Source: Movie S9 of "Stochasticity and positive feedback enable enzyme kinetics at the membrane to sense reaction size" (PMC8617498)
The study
The authors reconstitute soluble enzymes that act on membrane-bound substrates (lipid kinases, lipid phosphatases and a Ras activator) on supported lipid bilayers, and follow their reactions on membrane areas of different size. There are no cells.

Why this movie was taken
It records the Ras activator in the panel. 20 nM SOS-HDPC (a catalytic N-terminal fragment of SOS), added from solution, exchanges nucleotide on membrane-bound Ras, converting Ras-GDP to Ras-GTP. The grey signal is 10 nM Alexa647-RBD(K65E), a fluorescent Ras-binding domain that binds Ras-GTP, so brighter membrane means more Ras-GTP. One field holds two regions under the same solution: at left, 5 × 5 µm membrane squares (corrals) separated by chromium lines that lipids and membrane proteins cannot cross; at right, unrestricted (free) bilayer. The membrane is flat throughout. Printed clock 00:00 to 08:00 (read as min:s), 49 frames, so about 10 s apart. Scale bar 10 µm.

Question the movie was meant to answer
How does the Ras-GTP signal change over time in the corrals and in the free bilayer?

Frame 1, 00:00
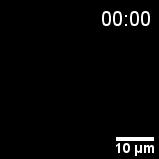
The membrane-bound Ras is at its starting point and presumably GDP-bound, but this frame doesn't measure that: the display is uniformly black, without even background noise, so neither the corrals nor the free bilayer can be told apart and Ras-GTP below the display's zero can't be excluded.

Ras is held on the bilayer and diffuses in its plane, while SOS arrives from solution, opens the nucleotide pocket and lets GDP leave so that GTP can bind. In other work, N-terminal domains of SOS mask its allosteric Ras site; anionic lipids such as PIP2 relieve this, and Ras bound at that site keeps SOS on the membrane [PMC5414354]. Whether Ras-GTP makes each SOS turn over faster is doubtful: single-molecule rates don't depend on the allosteric nucleotide, whereas truncated SOS is recruited somewhat better by Ras-GTP, mildly so for this fragment, and Ras-GTP speeds release of autoinhibition in full-length SOS [PMC11480760]. Either step would give positive feedback, and one engaged SOS can convert hundreds of Ras. The K65E sensor binds and unbinds fast enough to follow Ras-GTP in real time [PMC11480760].

The experiment tests whether membrane area alters these kinetics. Solution SOS and RBD reach both regions, but the chromium barriers confine Ras and any bound SOS to 25 µm² patches. If activation depends on a few recruitment events, separate corrals could start at different times, whereas on free bilayer lateral diffusion would share each SOS molecule's output over a wide area.

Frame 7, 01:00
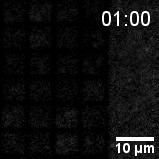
Ras is beginning to load GTP, after a lag. For about the first 40 s the RBD signal stays barely above background in both regions, then it climbs between 00:40 and 01:00. The first clear start includes one corral, which at 00:50 already matches or slightly exceeds the free bilayer; by 01:00 the free bilayer, rising fairly evenly, has overtaken it and is brighter than every corral, about 2.5 times a typical one. The lag probably combines delivery of SOS and RBD with slow release of SOS autoinhibition. The later steepening fits Ras-GTP feedback but doesn't prove it, since SOS still accumulating on the membrane would look similar.

Both regions share one solution, so delivery alone doesn't easily explain the free bilayer's lead. Probably Ras-GTP made there by the earliest SOS spreads and engages other SOS, whereas the chromium barriers keep such a start within one corral. Unequal Ras density or illumination remains possible. The corrals already span about threefold in RBD signal, wider than the noise within a corral, as scattered recruitment would predict.

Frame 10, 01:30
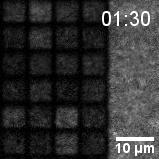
Ras-GTP production is now at its fastest so far on the free bilayer and running well ahead of the corrals. RBD signal there climbs by a larger amount in every 10 s step and is now almost three times that of a typical corral. It rises across the whole visible area without a spreading front, so activation probably starts at many sites and diffusion blends their output.

Every corral has also gained Ras-GTP, but at its own pace. Most of the leaders at 01:00 still lead, next to much dimmer neighbours. Each corral is roughly even inside, and the steps fall at the chromium lines, as expected if Ras mixes within a corral within seconds but can't cross. Corrals probably differ in how many SOS molecules they have captured and activated. But if SOS molecules only arrived at random and each worked alone, the corrals would scatter while their average kept pace with the free bilayer. Instead the average lags far behind, as it should if Ras-GTP from one SOS helps engage the next and the barriers stop that sharing. Unequal Ras density remains possible; similar final plateaus would argue against it.

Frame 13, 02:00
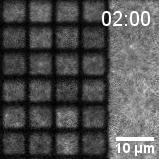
Ras-GTP production is still running fast in the corrals while it has nearly stopped on the free bilayer. RBD signal in a typical corral has more than doubled in 30 s: the late corrals are climbing at their full pace up to 02:00, while the average over all corrals peaked around 01:50 and is only starting to slow. The free bilayer is still ahead, but it gained proportionally less and its last 10 s step is about a sixth of its fastest. Its slowing probably means that Ras-GDP is running down; RBD binding nearing its limit could look similar.

The late corrals are catching up: the brightest corral was about three times the dimmest at 01:30 and is now only about 1.6 times. This favours different activation histories over fixed differences in Ras density. Probably each corral eventually captures enough active SOS for its own Ras-GTP feedback to take hold, despite the barriers. The confinement so far looks like a delay with variable timing, not a block. The plateaus will show whether corrals and free bilayer reach the same final Ras-GTP.

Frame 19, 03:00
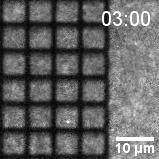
Ras-GTP production is now running out of substrate in most corrals, as it already had on the free bilayer, where RBD signal has gained only about 6% since 02:00. The late corrals rose most, mainly before about 02:40, by up to four fifths, while the early leaders gained a third or less, so the array has converged on a narrow range. That supports similar Ras densities and differences mainly in activation timing. Without an added GAP, and with slow intrinsic hydrolysis known for Ras, a corral that starts late can still reach the same end state, since little Ras-GTP is lost.

Corrals remain dimmer than free bilayer, by about a fifth for a typical corral. Because even the brightest early leader is slowing below it, the remaining gap is probably not just delay: lower accessible Ras or optical losses near the chromium could contribute. Part of the earlier brightness lead may share that cause, but a fixed offset can't explain how much the gap has narrowed.

A bright spot in one leading corral is visible in each frame from 02:30, moving by one to two micrometres at a time. It is probably a local RBD-bearing cluster, not a reaction front. On free bilayer another spot recurs in one place beside the chromium between 02:10 and 02:40, so it is probably trapped.

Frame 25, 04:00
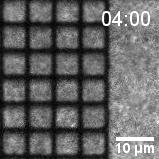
Ras nucleotide exchange has reached a plateau in both regions. RBD signal on the corrals and the free bilayer changes no more over this minute than it flickers between neighbouring frames. SOS is probably still active but finds little Ras-GDP left to convert, with almost no GTP hydrolysis to regenerate it. A limit on RBD binding could also flatten the signal.

The corrals now sit in a narrow range whether they started early or late, so their timing differences have left little trace in the end state. Their lower signal than free bilayer has stopped narrowing, which strengthens the case for a fixed offset in accessible Ras or collected light rather than unfinished reaction.

In one former leader, one or two bright spots appear at changing positions but only within that corral. They are probably mobile RBD-bearing clusters or aggregates on the membrane, held in by the chromium; 10 s sampling can't exclude separate binding events.

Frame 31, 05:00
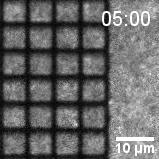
Ras stays at its plateau in both regions: RBD signal on the corrals and the free bilayer shows no decline beyond frame-to-frame flicker, and the offset between them persists. A steady signal doesn't mean that exchange has stopped. SOS only opens the nucleotide pocket, so any still bound probably keeps swapping nucleotide on Ras, with no net change because solution GTP is presumably in large excess. The lack of decline also argues against appreciable net GTP hydrolysis or sensor bleaching, although RBD exchanging with solution would replace bleached molecules.

No corral drops back toward the inactive state, so confinement changed when Ras was activated without making that activation reversible on this timescale.

A bright spot in the former leader is present in every frame, always near one corner and moving about a micrometre or less between frames, with a second spot elsewhere in the corral at 04:10 and 04:50. Such short steps favour a lasting, slowly moving cluster over unrelated binding events, which should land anywhere in the corral. The faint spots on free bilayer last about one frame and can't be followed.

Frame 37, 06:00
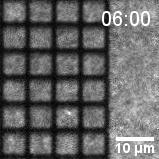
Ras remains at its GTP-loaded plateau in both regions: over this minute RBD signal changes little more than it flickers between neighbouring frames, and the free bilayer keeps its offset over the corrals. The plateau has now lasted longer than the rise that produced it, which further supports very slow net loss of Ras-GTP, though turnover balanced by continuing SOS exchange would look the same.

The bright cluster in the former leader has left the corner it had favoured. It can be followed frame by frame: bright at 05:10, fainter at 05:20 and 05:30 as it works along one side of the corral, bright again from 05:40, then near the far edge by 06:00, in steps of about 1.4 µm or less and always inside the same corral. A fainter second spot shows at 05:10 and 05:20. A mobile RBD-bearing aggregate confined by the chromium is the likely reading, although fading between frames leaves some doubt about its identity. The surrounding Ras-GTP signal doesn't change as it moves, so it gives no sign of driving local activation.

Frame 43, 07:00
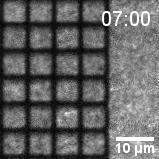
Ras stays at its GTP-loaded plateau: RBD signal on the corrals and the free bilayer shows no trend beyond flicker over this minute, and the offset between them persists. Confinement therefore still leaves no visible sign in the end state beyond that offset, and no corral reverts to the inactive state.

The bright cluster in the former leader stays in the part of the corral it had reached. It dims at 06:10, returns by 06:20, shifts by only about a micrometre through 06:50, and looks drawn out at 07:00, when a second peak lies about 2 µm from the first. In other work Ras on such bilayers diffuses at about 3 µm²/s [PMC5414354] and would cross a corral within seconds, so this is probably a large, slow or intermittently trapped RBD-bearing aggregate, with a second one beside it at 07:00.

On free bilayer, a faint spot beside the chromium recurs from about 06:30 to 07:00, and a somewhat clearer one away from the chromium is found in most frames from 06:20, shifting by a micrometre or two. Not all spots there last a single frame.

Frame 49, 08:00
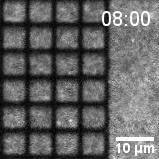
Ras ends the movie close to the same GTP-loaded plateau: over this last minute RBD signal in both regions mostly flickers, and the free bilayer keeps its offset over the corrals. Compared with 05:10 to 06:00 both are 2 to 3% dimmer, a shared drift that could be sensor bleaching, focus or slight net loss of Ras-GTP. Overall, confinement delayed Ras activation and made its timing vary between corrals, but every corral in view converged on a similar end state. That fits scattered SOS activation events whose output the chromium barriers keep local, followed by near-complete exchange with nothing fast to reverse it. SOS itself was never imaged, so recruitment and feedback remain inferences.

The cluster in the former leader wanders through the half of the corral it had occupied until 07:40, then drifts just past the middle by 07:50 and a little farther by 08:00, in steps of about 1.5 µm or less; a fainter second spot accompanies it in the last two frames. It never crosses the corral in one interval, so a persistently slow aggregate still fits. On free bilayer, a faint spot stays in nearly the same place from 07:40 to 08:00, so some spots there probably mark slow or trapped aggregates too.

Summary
SOS from solution opens the nucleotide pocket of membrane-bound Ras, so GDP leaves and GTP can load; RBD reports the Ras-GTP. In other work, Ras-GTP favours recruitment of truncated SOS and speeds autoinhibition release in full-length SOS, giving positive feedback without making each SOS turn over faster [PMC11480760]. Here RBD signal stayed near background for about 40 s, probably while SOS and RBD arrived and autoinhibition was released. One corral started as early as the free bilayer, but by 01:00 the free bilayer led them all; it rose evenly, without a spreading front, was fastest around 01:30 and nearly level by 02:00. Corrals lagged at differing paces: at 01:30 a few leaders sat beside much dimmer neighbours, with steps at the chromium lines. Half-rise came at about 82 s on the free bilayer and 89 to 118 s in the corrals. By 03:00 to 04:00 the array had converged. Both regions then held a near plateau to 08:00, dimming together by 2 to 3% late on, probably because little Ras-GDP remained and nothing quickly reversed loading. SOS was not imaged, so recruitment and feedback are inferred.

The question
Ras-GTP rose after a lag and then levelled in both regions, but it rose earlier and evenly on the free bilayer and later, with variable timing, in the corrals. The movie answers this clearly for the time course in this field: 01:00 and 01:30 show the lead and the corral variation, 02:00 to 03:00 the catching up, and 04:00 to 08:00 the plateaus. Corrals ended about a fifth dimmer, too small to explain the almost threefold gap at 01:30, and corrals that started early did not end brighter. It answers only partly why. Chance SOS arrivals alone would scatter the corrals around the free-bilayer time course; that nearly all lag it points to feedback that barriers keep local. In the companion movie with 2 nM SOScat (S10), corrals and free bilayer rise together, so chromium alone needn't delay Ras activation, though enzyme dose and speed also differ there. One field, without total Ras or SOS signal, can't exclude regional differences in membrane composition or SOS binding.

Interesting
First, equal-sized corrals under one solution activated at different times yet ended alike. This probably reflects chance differences in how many SOS molecules each captured and activated (moderately sure; uneven membrane composition is an alternative). Labelling SOS sparsely and repeating the reaction in the same corrals would show whether timing follows SOS arrivals and whether the leaders change.

Second, the corral plateau stayed below the free bilayer. A similar offset appears in the companion lipid-kinase movie (S8), with another substrate and sensor, which favours light lost near chromium over less Ras (a guess; the offset is absent in S10, under uneven illumination). Labelled Ras and a lipid dye, imaged in both regions, would decide.

Third, a bright RBD spot wandered within one early-leading corral from 02:30 to the end, in steps of about 2 µm or less per 10 s, sometimes with a second spot. That is an apparent diffusion of roughly 0.02 µm²/s, about a hundredfold slower than Ras on similar bilayers [PMC5414354]. It is probably a confined aggregate (fairly sure), possibly containing SOS (a guess; it became clear only after that corral led, and this is one corral). Faster two-colour imaging of SOS and RBD, plus RBD on membrane lacking Ras, would test this.

